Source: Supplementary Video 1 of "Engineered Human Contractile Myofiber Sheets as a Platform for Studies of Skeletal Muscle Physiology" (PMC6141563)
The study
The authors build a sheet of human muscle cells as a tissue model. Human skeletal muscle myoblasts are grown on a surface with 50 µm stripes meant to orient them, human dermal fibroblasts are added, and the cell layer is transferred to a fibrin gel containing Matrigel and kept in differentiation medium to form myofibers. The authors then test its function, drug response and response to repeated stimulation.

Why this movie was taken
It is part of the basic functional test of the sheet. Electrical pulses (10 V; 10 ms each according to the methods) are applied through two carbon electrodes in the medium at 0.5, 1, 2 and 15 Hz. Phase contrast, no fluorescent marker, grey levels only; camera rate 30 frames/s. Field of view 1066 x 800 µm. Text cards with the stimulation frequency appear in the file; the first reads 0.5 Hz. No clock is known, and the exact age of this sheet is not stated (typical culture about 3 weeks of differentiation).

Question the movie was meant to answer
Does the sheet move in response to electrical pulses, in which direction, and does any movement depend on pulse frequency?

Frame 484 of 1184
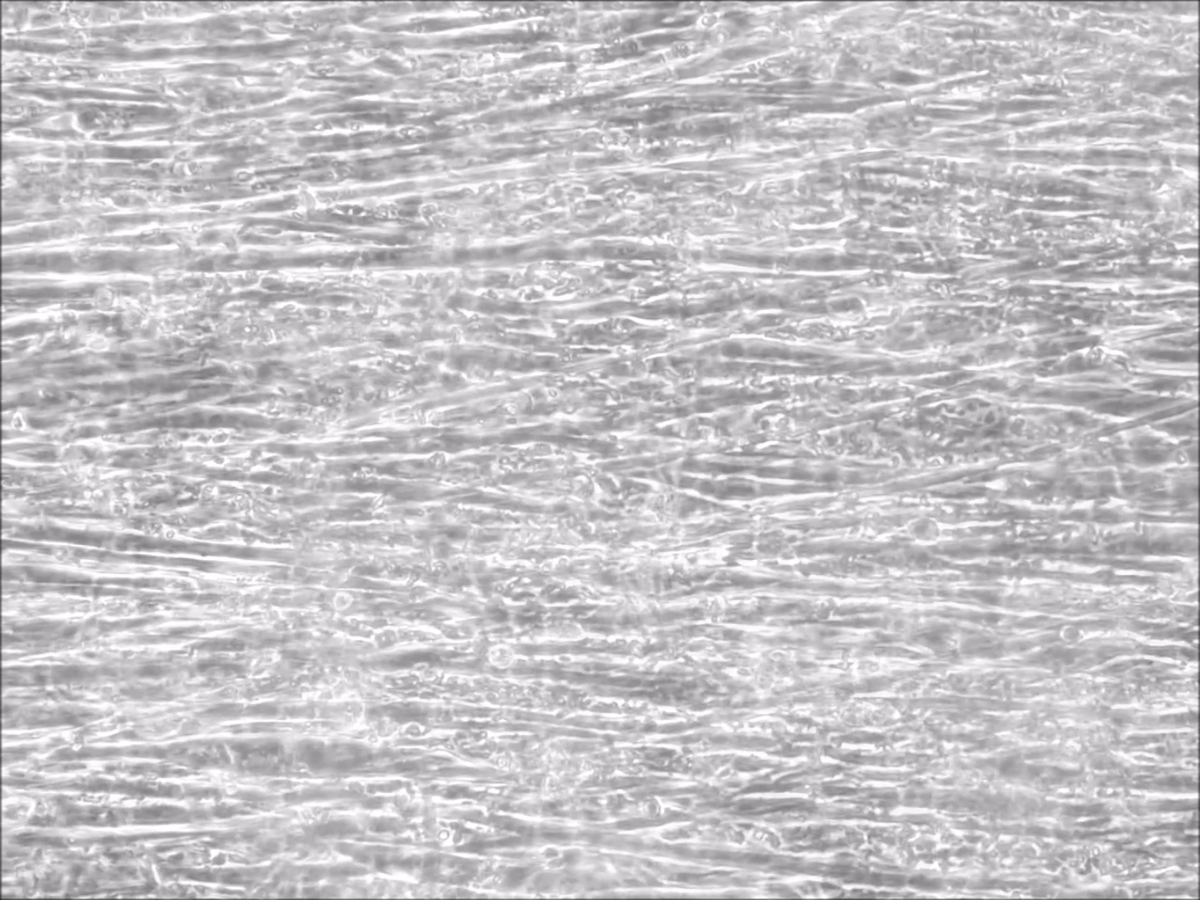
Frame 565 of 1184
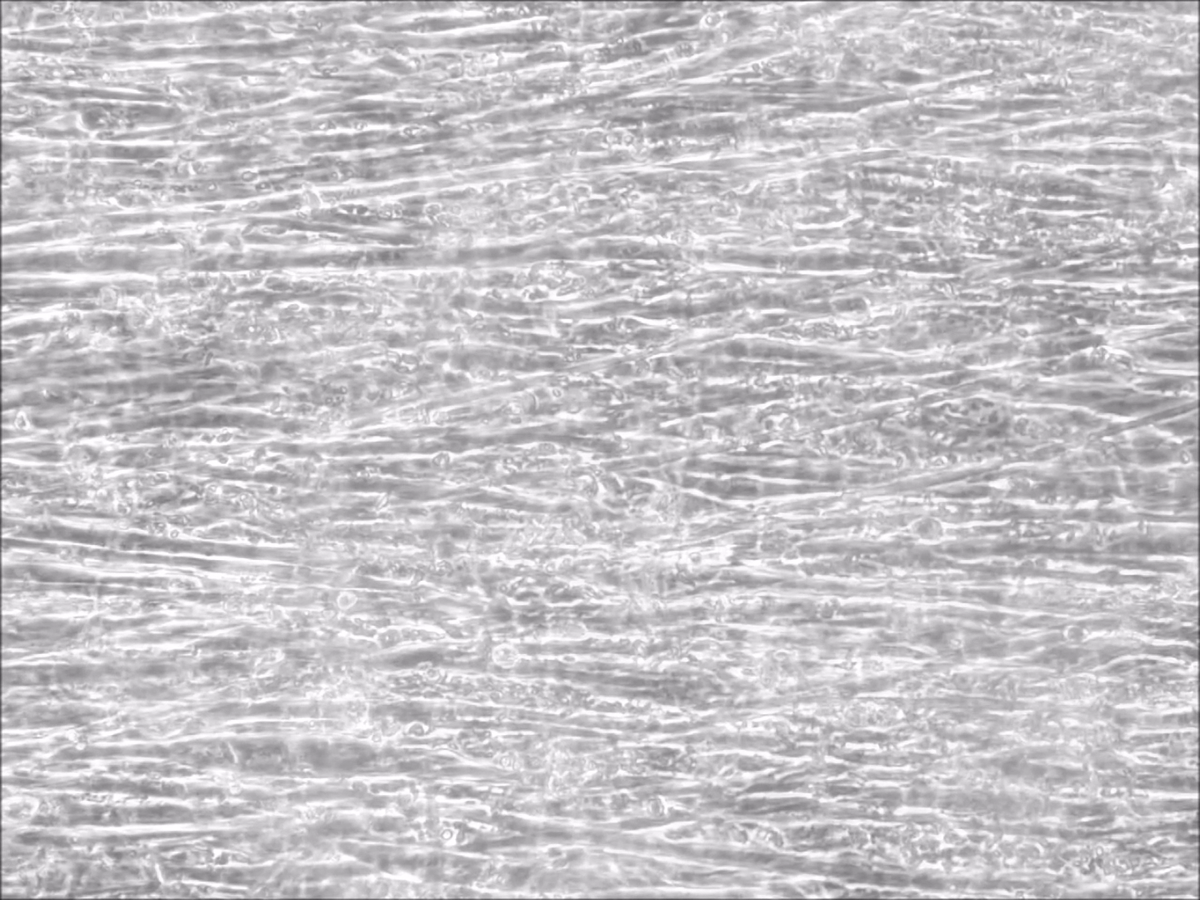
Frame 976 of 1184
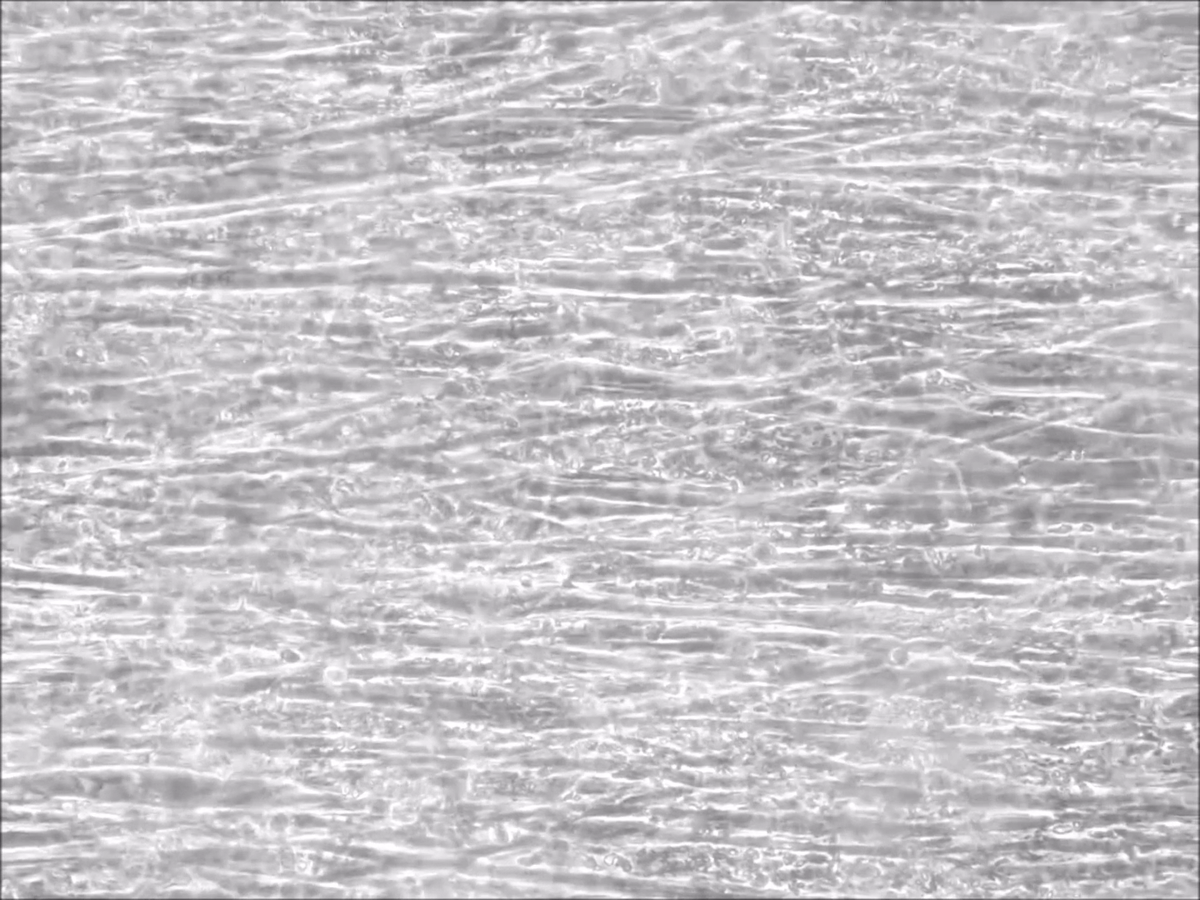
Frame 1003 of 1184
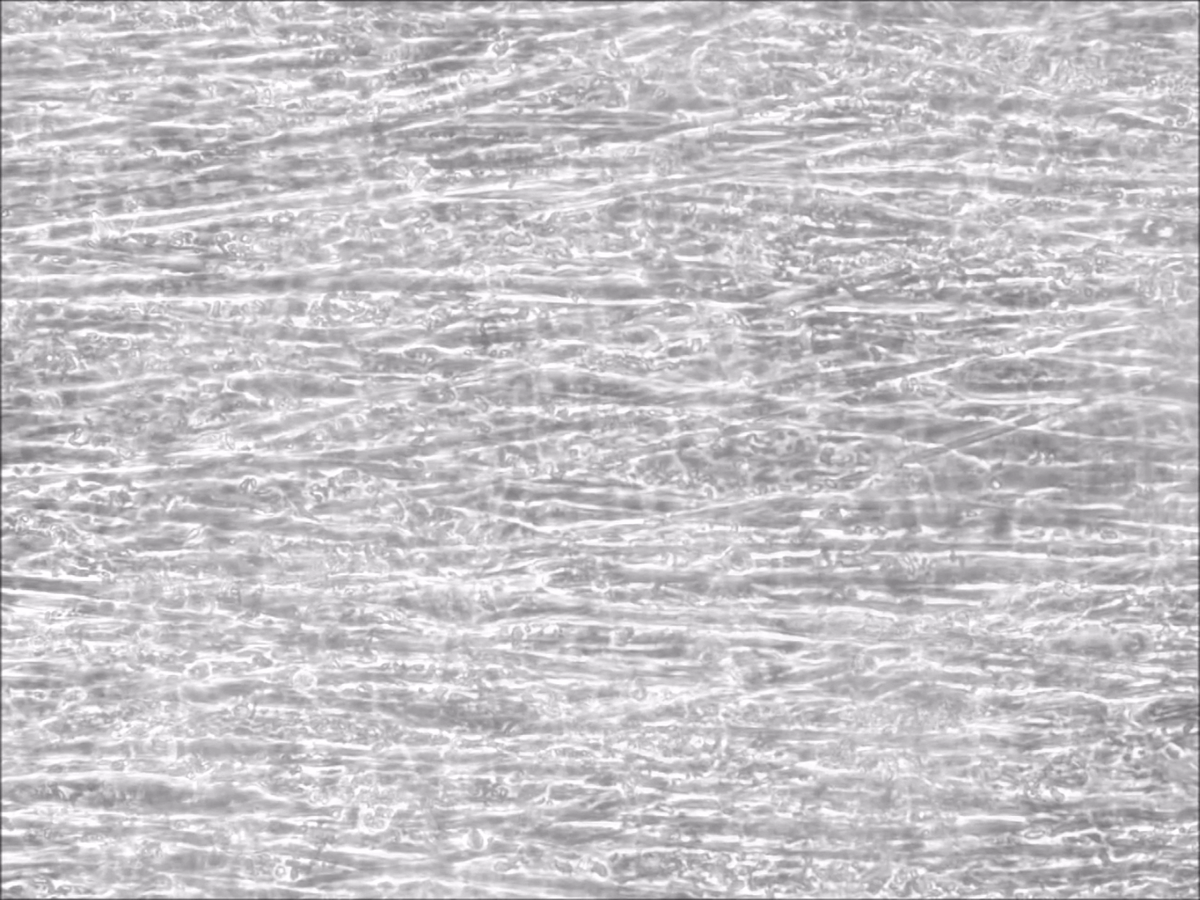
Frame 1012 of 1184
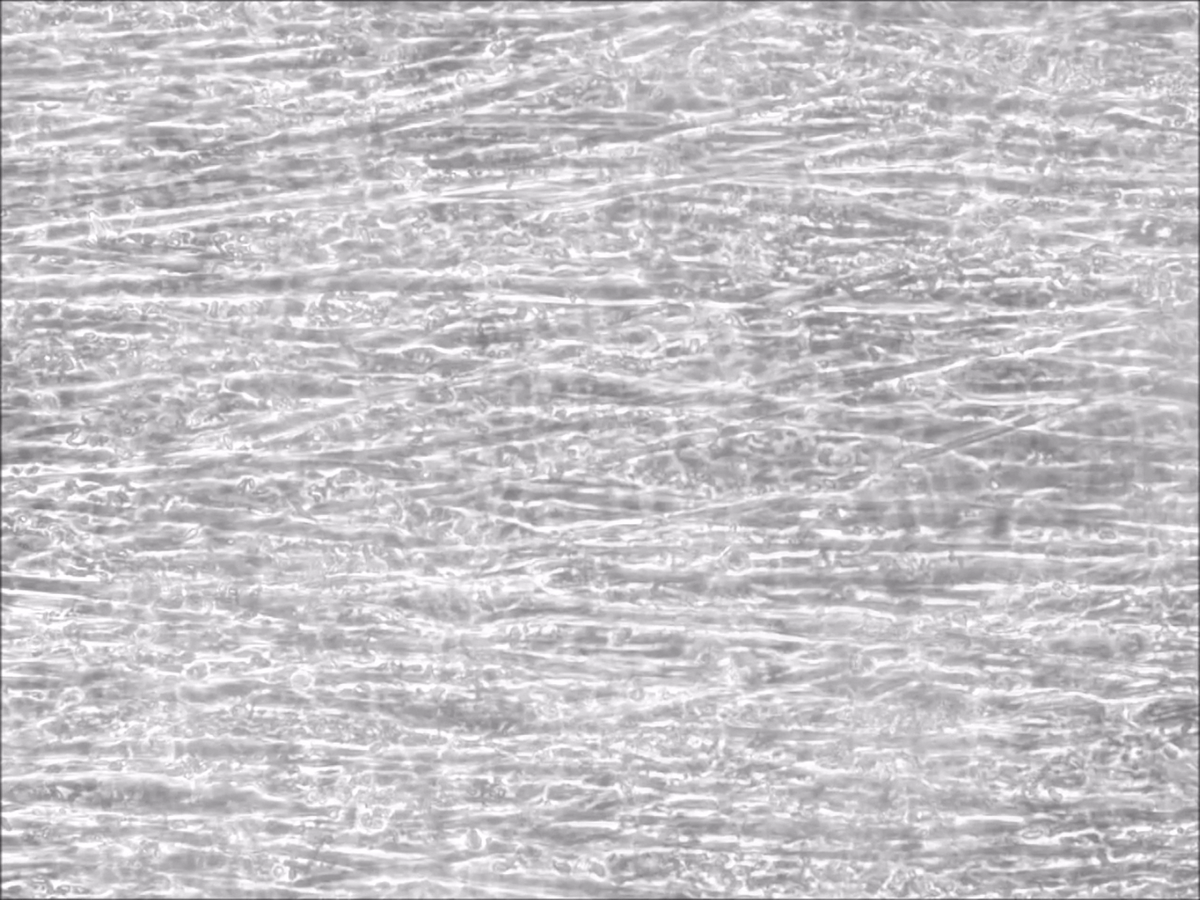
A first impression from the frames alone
At 2 Hz, summation builds and then sags while the fall between pulses does not shrink. Seen, from displacement in the notes: peaks rise from 98 to 119 µm by the third response, then sag to 101 µm. Troughs fall proportionally more, from 87 to 64 µm, so late responses return at least as far between pulses as those near the peak. Known: sag in unfused tetani is a feature of fast-twitch muscle linked to shorter twitches (PMC5358005), whereas fatigue commonly slows relaxation. Inference: responses may shorten during the train, which fits sag better than simple fatigue. It is unusual that this sheet fuses partly at only 2 Hz, a slow behaviour, yet sags. Gel mechanics could contribute to both.

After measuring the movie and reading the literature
Muscle-sheet twitches shrink and shorten pulse by pulse
In one lab-grown human muscle sheet pulsed twice a second, movement built up for three pulses and then declined while relaxation came earlier, but the same sheet's twitches also shrank and shortened at slower rates, so this is probably an ordinary pulse-by-pulse change and not a special 2 Hz effect.

This rests on one sheet and one 2 Hz train. Force, calcium, fibre type and a passive gel could not be tested, and no other movie has a 2 Hz train, so the cause stays open.

A sheet of human muscle fibres pulsed at 2 Hz has no time to relax fully, so responses add up. Tracking confirms the reader's description: peak displacement grows from 98 to 118.6 um by the third response, then sags to 101 um by the eighth. Trough values are distorted because only every second frame is decoded. At a fixed 14 frames after each pulse, the fall grows from 20% to 28% of peak. The time from pulse to 85% of peak shortens from 13.1 to 11.5 frames. Measured from the peak instead, it lengthens at the second response (5.4 to 6.8) and only then shortens to 4.9.

The deciding control lies in the same movie. In 3 of 3 unfused trains the last response is smaller or declining and shorter than the first. At 0.5 and 1 Hz, where twitches are nearly separate, four pulses cost 11% and 13% of amplitude and bring half-fall forward from 17.7 to 16.2 and 18.4 to 15.9 frames. First twitches are full-sized again in later trains. The decline is therefore not created by 2 Hz summation.

Summing the sheet's own first twitch gives no sag. Adding the amplitude decline measured at 0.5 or 1 Hz predicts 10-14% sag, near the 15% seen; adding only the measured shortening predicts 2-5%. Adding both overshoots, at 20-27%, and the fitted durations at 2 Hz stay longer than the first twitch after the start. So amplitude decline probably carries most of the sag, but the split is model-dependent. The reader's 'responses shorten' is supported from the second response on; shortening as the main cause is not.

Slow-relaxation fatigue is contradicted, and 15 Hz climbs to 185 um without sag. Partial fusion at 2 Hz is expected, since a twitch takes about 0.6 s to half fall. No fibre type follows.

Fig 2A of the paper plots another 2 Hz train with the same shape, milder, without comment. Against generality, Fig 5A shows no visible decline over five 1 Hz pulses, the two-month sheet declines 5% without steady shortening, and the ryanodine sheet does not shorten.

Sag with twitch shortening is well described in animal muscle, the nearest paper being PMC5358005. What is left is a modest new case in one engineered sheet. Repeated trains with force and calcium in several sheets would settle it.

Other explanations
1) Fast-fibre sag driven by twitch shortening (about 0.15 as main cause). For: responses shorten after the second; no sag at 15 Hz. Against: shortening alone predicts only 2-5% sag; amplitude falls equally at 0.5 Hz. PMC5358005 says sag sorts human fibre types poorly.
2) Fatigue with slowed relaxation (about 0.05). Against: relaxation ends earlier, recovery between trains, 15 Hz displacement large. For: amplitude does fall.
3) Passive gel with equal force pulses (about 0.05 alone). The linear equal-pulse model gives no sag; that this holds for the real gel is inference. Gel nonlinearity could explain the sub-linear second response and the slow tail (about 8 um remaining at clip end).
4) Fewer fibres recruited or electrode/excitability loss (about 0.1 as the source of falling amplitude). Not excluded; no test possible in these movies.
5) Tracking, focus or sampling artefact (about 0.03). NCC 0.66-0.72 at peaks, 12 patches agree, fixed-lag measurement removes aliasing.

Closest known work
Nearest: PMC5358005 (opened). Sag in unfused tetani follows shortening of twitches after effective early summation; it cites shortening in repeated separate twitches and clear sag in some human muscle. Same: build-up, decline, shorter responses also in separate twitches. Differs: isolated mouse muscle, isometric force, 35% sag in EDL. What is left as new is only its appearance, in displacement, in one engineered human sheet.
PMC5021327 (opened): rat motor-unit tetani decompose into unequal responses, some fast fatigable units giving later ones smaller than the single twitch.
PMC4337710 (opened): human myobundles, twitch kinetics and 5-20 Hz force-frequency; no sag in passages read.
PMC10284414 and PMC11464147: abstract openings only.

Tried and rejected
Raw relaxation times and slopes on spline traces: aliased, and undefined at 50% inside the 2 Hz train; they showed no clean trend. Duration-only models: poor fit. Combined measured amplitude and duration trends: overshoot the sag. Fig 2A not available as a file, read by eye. A check returned nothing; first Video 2 track clipped by the search window, redone (patch 0 unreliable, NCC 0.13). Video 4 not used.

